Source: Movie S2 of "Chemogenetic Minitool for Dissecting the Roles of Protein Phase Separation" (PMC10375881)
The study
The authors build a pair of small protein tags, CEL (from cereblon) and ZIF (from Ikaros), designed to bind each other when the drug lenalidomide is present, and test whether the pair can be used to control proteins in living cells.

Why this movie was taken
It is part of a test of the tag pair on cell signalling. CEL is fused to the catalytic domain of SOS (SOScat, an activator of Ras and so of the ERK pathway) with a near-infrared tag; ZIF is fused to a plasma-membrane anchor (CAAX) with a red tag. The cells, HEK293 in the related figure, receive lenalidomide. The frames show one green channel: ERK-SPARK, a fluorescent reporter of ERK activity, designed to gather from a diffuse state into bright droplets when ERK is active. The near-infrared and red tags are not shown. The printed clock runs from 0 to 69 min, about one frame per minute. The drug dose, exact time of addition and scale are not given for this movie.

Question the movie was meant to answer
Does the ERK reporter signal change in these cells during lenalidomide treatment, and if so, when and where?

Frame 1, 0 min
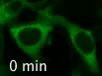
These HEK293 cells carry an ERK pathway that can be switched on by a drug. Normally, growth-factor receptors bring SOS to the plasma membrane, where it loads Ras with GTP; Ras then drives Raf, MEK and finally ERK. Here lenalidomide should glue CEL-SOScat to the ZIF-CAAX anchor, placing the catalytic domain beside Ras without any receptor signal. Neither tag is visible, so recruitment has to be inferred from ERK's output.

ERK-SPARK reads that output. In published designs, ERK phosphorylates a substrate peptide on the reporter, a phosphopeptide-binding domain on other copies captures it, and multivalent oligomer tags turn this binding into droplets; phosphatases can reverse it. The readout is therefore redistribution of existing reporter, not new synthesis.

At 0 min the reporter is still dispersed. It fills the cytoplasm of the two best-resolved cells fairly smoothly, including their tapered ends, with no distinct droplets; mild unevenness probably reflects cell thickness and organelles. The nuclei are dark, probably because the oligomeric reporter is too large to enter, so nuclear ERK activity would go largely unreported. ERK activity in the cytoplasm thus appears low, or at least below the level needed for condensation, giving a baseline against which droplets should stand out.

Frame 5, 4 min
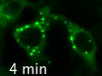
ERK has now become active enough in these cells to condense its reporter, and the switch is abrupt. ERK-SPARK stays dispersed through 2 min; at 3 min small droplets appear in both well-resolved cells, more in the triangular one, and by 4 min they are brighter and more numerous while the cytoplasm between them dims. That loss fits existing reporter moving into droplets, since minutes are too short for much new synthesis. A silent lag followed by rapid growth suggests that phosphorylated reporter had to build up past a condensation threshold, so ERK itself may have risen earlier and more gradually.

Droplets form around the nucleus and in the cell extensions, not only at the edge, as expected if ERK diffuses away from membrane-bound Ras. One spot within the elongated cell's nuclear outline may lie in cytoplasm above or below it. The timing fits lenalidomide recruiting SOScat. The study's companion movies of vehicle-treated cells and of lenalidomide without ZIF show no droplets over the same period, so the response probably needs both drug and anchor; recruitment itself remains unseen in these cells.

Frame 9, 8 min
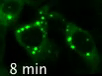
ERK output now appears sustained, and the condensed reporter is moving from forming new droplets to consolidating existing ones. The third cell, at the field's edge, joins clearly: its hazy patch at 4 min is a compact, bright droplet from 5 min on, so all three visible cells respond within minutes of one another.

In the elongated cell, the droplet at the lower nuclear border brightens while the surrounding cytoplasm dims, as expected if dispersed reporter is still being captured. In the triangular cell, the row along the upper edge largely persists, but below the nucleus two droplets stay bright as their small neighbours fade. This looks like coarsening, perhaps by reporter exchanging through the cytoplasm (Ostwald ripening) or by fusion, though no clear merger is visible and small droplets could simply leave focus.

Droplet persistence suggests that phosphorylation still keeps pace with phosphatases. Fewer droplets therefore need not mean less ERK activity.

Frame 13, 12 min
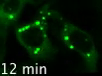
ERK output appears to be holding at a plateau: the large droplets in all three cells persist, no clear new ones form, and the dispersed reporter stays at a broadly similar level. Phosphorylation is probably still balancing phosphatase activity, with reporter near equilibrium between droplets and cytoplasm, although droplets that dissolve slowly could hide a modest fall in ERK activity.

Coarsening continues slowly. In the triangular cell, the three droplets along the upper edge crowd into an almost continuous bar, squeezed into the thin cytoplasm between nucleus and plasma membrane, and the pair below the nucleus comes into contact by 12 min. Both groups keep separate lobes, so contact is clearer than fusion; stiff, viscous droplets or tethering could delay rounding, but overlap in projection could look the same. Several faint droplets dim, including one below that nucleus and the one within the elongated cell's nuclear outline, which fits ripening or loss of focus.

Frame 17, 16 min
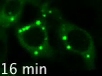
ERK output still looks high enough to maintain the large droplets in all three cells, but the reporter is increasingly concentrated in fewer of them. In the elongated cell, the two faint droplets beside the upper nuclear border fade stepwise into the cytoplasm, and the one within the nuclear outline is lost; in the triangular cell, a small droplet on the nucleus's right flank dims. Gradual loss of the smallest while the largest persist fits Ostwald ripening. A modest fall in ERK activity could also dissolve small droplets first, and several mid-sized ones do look slightly dimmer. The nuclear outlines sharpen too, so a focus or cell-height change may contribute.

The pair below the triangular cell's nucleus separates steadily, so the contact at 12 min was transient or only overlap in projection, not an early step of fusion. The upper-edge bar stays together with its lobes still visible, perhaps because thin cytoplasm confines it.

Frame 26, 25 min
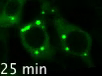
ERK output probably still supports the condensed state, and reporter is still being redistributed from small droplets. The large droplet above the triangular cell's nucleus enlarges slightly, by about a tenth in cross-section since 16 min, while smaller ones shrink gradually. The droplet at that nucleus's upper right becomes faint, its neighbour on the right flank disappears, and those at the elongated cell's lower end and in the third cell dim.

In the triangular cell this fits ripening, in which the largest droplet gains what small ones lose. The elongated cell's pair beside the nucleus does not grow, and dispersed reporter looks somewhat brighter in the triangular cell and above the elongated cell's nucleus. That would fit some reporter being released as phosphatases or feedback on the pathway begin to win; however, the elongated cell also narrows, and thicker cytoplasm could look brighter.

The upper-edge bar shortens late, from a beaded row to two lobes, as the triangular cell's adjacent edge draws inward. Partial fusion is plausible, but crowding could blur the lobes together. The pair below the nucleus approaches and parts again without merging.

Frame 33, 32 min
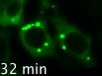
The balance keeps shifting slowly toward dissolution, which would fit ERK output easing while staying high enough to hold the largest droplets. The two small droplets in the processes above the triangular cell fade stepwise, mostly after 27 min, and the one at its nucleus's upper right nearly vanishes. In the third cell, the droplet dims as the cytoplasm around it brightens, and dispersed reporter also rises below the triangular nucleus. Reporter released by phosphatases would produce this pairing, which ripening alone would not, although cell rounding or focus drift could contribute. The elongated cell's two droplets beside the nucleus persist, so the decline is partial and uneven.

The upper-edge bar lengthens again, and from about 28–30 min a small droplet separates from its inner end toward the large neighbour, so part of the merging suggested at 25 min was probably crowding. The rest of the bar stays one elongated body in which the three original beads can no longer be told apart, so partial fusion of the others is still possible. Below the nucleus, the pair moves apart as one droplet slides up along the nuclear border, probably carried by cytoplasmic movement as the cell changes shape.

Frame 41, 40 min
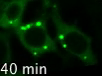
ERK output still seems sufficient to hold the largest droplets, while the smallest continue to lose reporter. The big droplets above the triangular cell's nucleus and beside the elongated cell's barely change. Meanwhile the bead between the upper-edge bar and its large neighbour fades, one droplet in the processes above disappears, and the droplet at the elongated cell's lower end dims.

The third cell does not continue toward dissolution: its droplet partly recovers from 35 min and, despite flicker, is about as bright at 40 min as at 37, while its cytoplasm dims somewhat. The opposite pairing at 32 min is therefore weaker evidence for phosphatase-driven release, and focus or cell shape may explain part of it. A slow ERK decline remains possible but unproven.

Below the triangular nucleus, one droplet moves outward to the cell margin, mostly after 35 min, and becomes smaller and dimmer, while its partner slides down the nuclear border. The cell's outline changes at the same time, so cytoplasmic flow probably carries them; shrinkage could be dissolution or movement out of focus.

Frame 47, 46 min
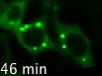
ERK output still appears sufficient to keep the reporter condensed more than 40 min after droplets first formed: the large droplets in the triangular and elongated cells persist, and the elongated cell's lower-end droplet no longer fades. No clear wave of new droplets or general dissolution appears, so phosphorylation probably still roughly offsets phosphatases, although slow droplet disassembly could mask a modest ERK decline.

The main change is mechanical. Below the triangular nucleus, the droplet at the cell margin reverses direction after 41 min, reaches the nuclear border by about 43–44 min, and stays there as the surrounding cytoplasm thins and the margin draws inward. Cell-shape change or cytoplasmic flow probably carries it. It brightens briefly at 43 min, so its dimming at 40 min was probably at least partly a focus effect rather than dissolution.

In the third cell, the droplet ends dimmer amid brighter cytoplasm, but its fluctuations and shape change leave reporter release uncertain.

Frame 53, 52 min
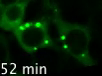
ERK output now looks uneven between cells. In the third cell, the remaining droplet dims from 47 min and is barely distinguishable by about 49 min, leaving mostly dispersed reporter at 52 min. That fits ERK falling below what condensation needs there, with phosphatases releasing reporter. Its nuclear outline also becomes rounder and clearer, however, so the droplet may have left the focal plane.

In the other two cells, the largest droplets persist, suggesting that phosphorylation still supports them or that they disassemble slowly. Smaller ones waver rather than fall steadily: the droplet below the triangular nucleus dips at 51 min and is bright again at 52 min, and the one at the elongated cell's lower end holds until about 50 min before dimming slightly as it moves toward the nucleus.

The upper-edge bar, three beads in the first minutes of the response, is now two droplets. The outer one is nearly twice as long as wide until 51 min and then looks round at 52 min, which would fit two of the old beads slowly coalescing. A change in viewing angle as that edge moves, or loss of one bead by ripening, could look similar. Cytoplasm thins around the elongated cell's paired droplets, so shape change probably still shifts droplets too.

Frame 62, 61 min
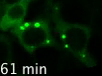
The cells are still losing their smallest condensates while the largest hold or grow, so ERK output seems enough to maintain established droplets but not to replace those that disappear. Below the triangular cell's nucleus, the droplet seen since early in the response weakens unevenly, becomes a hazy patch by 60 min and is barely visible at 61 min. The faint bead between the upper-edge pair and its large neighbour also vanishes. That large neighbour, meanwhile, has grown gradually to about one and a half times its 12 min cross-section, so ripening, with reporter passing through the cytoplasm from small droplets to the largest, is well supported in this cell. The elongated cell's pair does not grow, and its lower member ends a little smaller, so slowly falling ERK activity may add to the losses. Loss of focus remains possible; the slight dimming elsewhere at 61 min is within frame-to-frame flicker.

The third cell forms no distinct new droplet, even as its shape shifts. This makes dissolution more likely than the focus loss considered at 52 min. Its dispersed reporter is brighter than its neighbours', so shortage of reporter is an unlikely cause; weaker ERK activity or stronger phosphatase activity there probably is.

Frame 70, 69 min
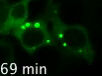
ERK output probably still sustains the largest condensates at the end of the movie, more than an hour after they first formed. The droplets above the triangular cell's nucleus stay large and separate, and the elongated cell's pair beside the nucleus persists. Beside the triangular nucleus, the mid-sized droplet facing the elongated cell moves out into the cell's corner and loses about a third of its cross-section, so reporter is still leaving smaller droplets. The third cell forms no lasting droplet.

The droplet below the triangular nucleus reappears faintly from 64 to 68 min before blurring again, so its near-loss at 61 min was at least partly a focus effect, weakening my reading of dissolution there. The elongated cell's lower-end droplet travels toward the nucleus as that end reshapes, probably carried by cytoplasm; its final dimming is within its recent fluctuation.

Overall, ERK-SPARK condenses around 3–4 min in perinuclear cytoplasm and cell extensions, then coarsens into the largest droplets and partly declines, unevenly between cells. This fits rapid, sustained ERK activation by recruited SOScat. Companion movies with vehicle, or with lenalidomide but no ZIF, stay dispersed, which supports the drug-induced pairing as the trigger. Slow droplet disassembly could still outlast falling ERK activity, and recruitment in these cells is unseen.

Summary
The design uses lenalidomide to join CEL-SOScat to membrane-anchored ZIF-CAAX, so that SOScat loads Ras with GTP and drives Raf, MEK and ERK. ERK then phosphorylates ERK-SPARK, whose copies bind one another and condense; phosphatases oppose this. At 0–2 min the reporter is dispersed through the cytoplasm and dark in the nuclei. Droplets appear in the two best-resolved cells at 3 min and brighten by 4 min as the surrounding cytoplasm dims; the third cell has a compact droplet from 5 min. Existing reporter therefore redistributes after ERK output probably crosses a condensation threshold. By 12 min a few large droplets hold much of the signal. Small ones then fade while the largest droplet in the triangular cell grows to about one and a half times its 12 min cross-section by 60 min, as expected from ripening. The elongated cell's droplets do not grow, so declining ERK activity or focus may also contribute. The third cell loses its distinct droplet at about 49 min, whereas the largest droplets in the other two persist to 69 min. Throughout, changes in cell shape probably shift droplets around the nuclei.

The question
Yes for when and where; the cause needs the companion movies. The reporter is dispersed at 0–2 min, forms droplets at 3–4 min, is strongly condensed at 12 min, and remains condensed in two of three well-seen cells at 69 min. Droplets lie in perinuclear cytoplasm and cell extensions, showing where reporter condenses rather than where ERK is activated; nuclear activity is probably unreported. This movie alone cannot show that lenalidomide caused the response, because the addition time is unknown and recruitment is unseen. In the study's companion movies, however, the reporter stays dispersed for 69 min with vehicle, and also with lenalidomide when ZIF is absent. Together they support ERK activation by drug-induced recruitment, although each movie shows only a few cells and I saw no catalytically dead SOScat or MEK-inhibitor test.

Persistence is weaker evidence. A related reporter, AMPK-SPARK, is reversible, but some clusters outlast the stimulus (PMC11443530), so droplets at 69 min suggest sustained ERK activity without proving it.

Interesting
1. The third cell loses its droplet by about 49 min despite brighter dispersed reporter than its neighbours. It may have weaker SOScat recruitment, stronger feedback or more phosphatase activity. Confidence is moderate, since focus could contribute. Image z-stacks with both tags and measure phospho-ERK in the same cells.

2. Above the triangular cell's nucleus, three close beads become two droplets by 52 min, the outer one rounding up, while the large neighbour stays separate to the end. In the study's fusion movie, drug-induced droplets built on oligomer tags merge promptly on contact, within seconds according to the authors. The ERK-SPARK beads may therefore be more viscous, tethered, or not truly touching in depth. The count is fairly certain; coalescence and material state are guesses. Photobleach half a droplet and track pairs in three dimensions.

3. ERK reporter condensation at 3 min may precede strong recruitment. In the companion recruitment movie, SOScat enrichment at the membrane becomes clear only at about 6 min on its clock and keeps rising beyond 20 min. A small recruited fraction may suffice because the cascade amplifies, but the cells differ and the drug times may too, so confidence is low. Image SOScat and ERK-SPARK together.

4. These cells reshape more than those in the two control movies: their outlines overlap less over each ten-minute step. The recruitment-movie cell also rounds and ruffles by 40 min. Ras–ERK signalling may alter adhesion or contractility, but one field per condition cannot exclude ordinary motility. Compare many cells with and without drug, with a MEK inhibitor, and with dead SOScat.

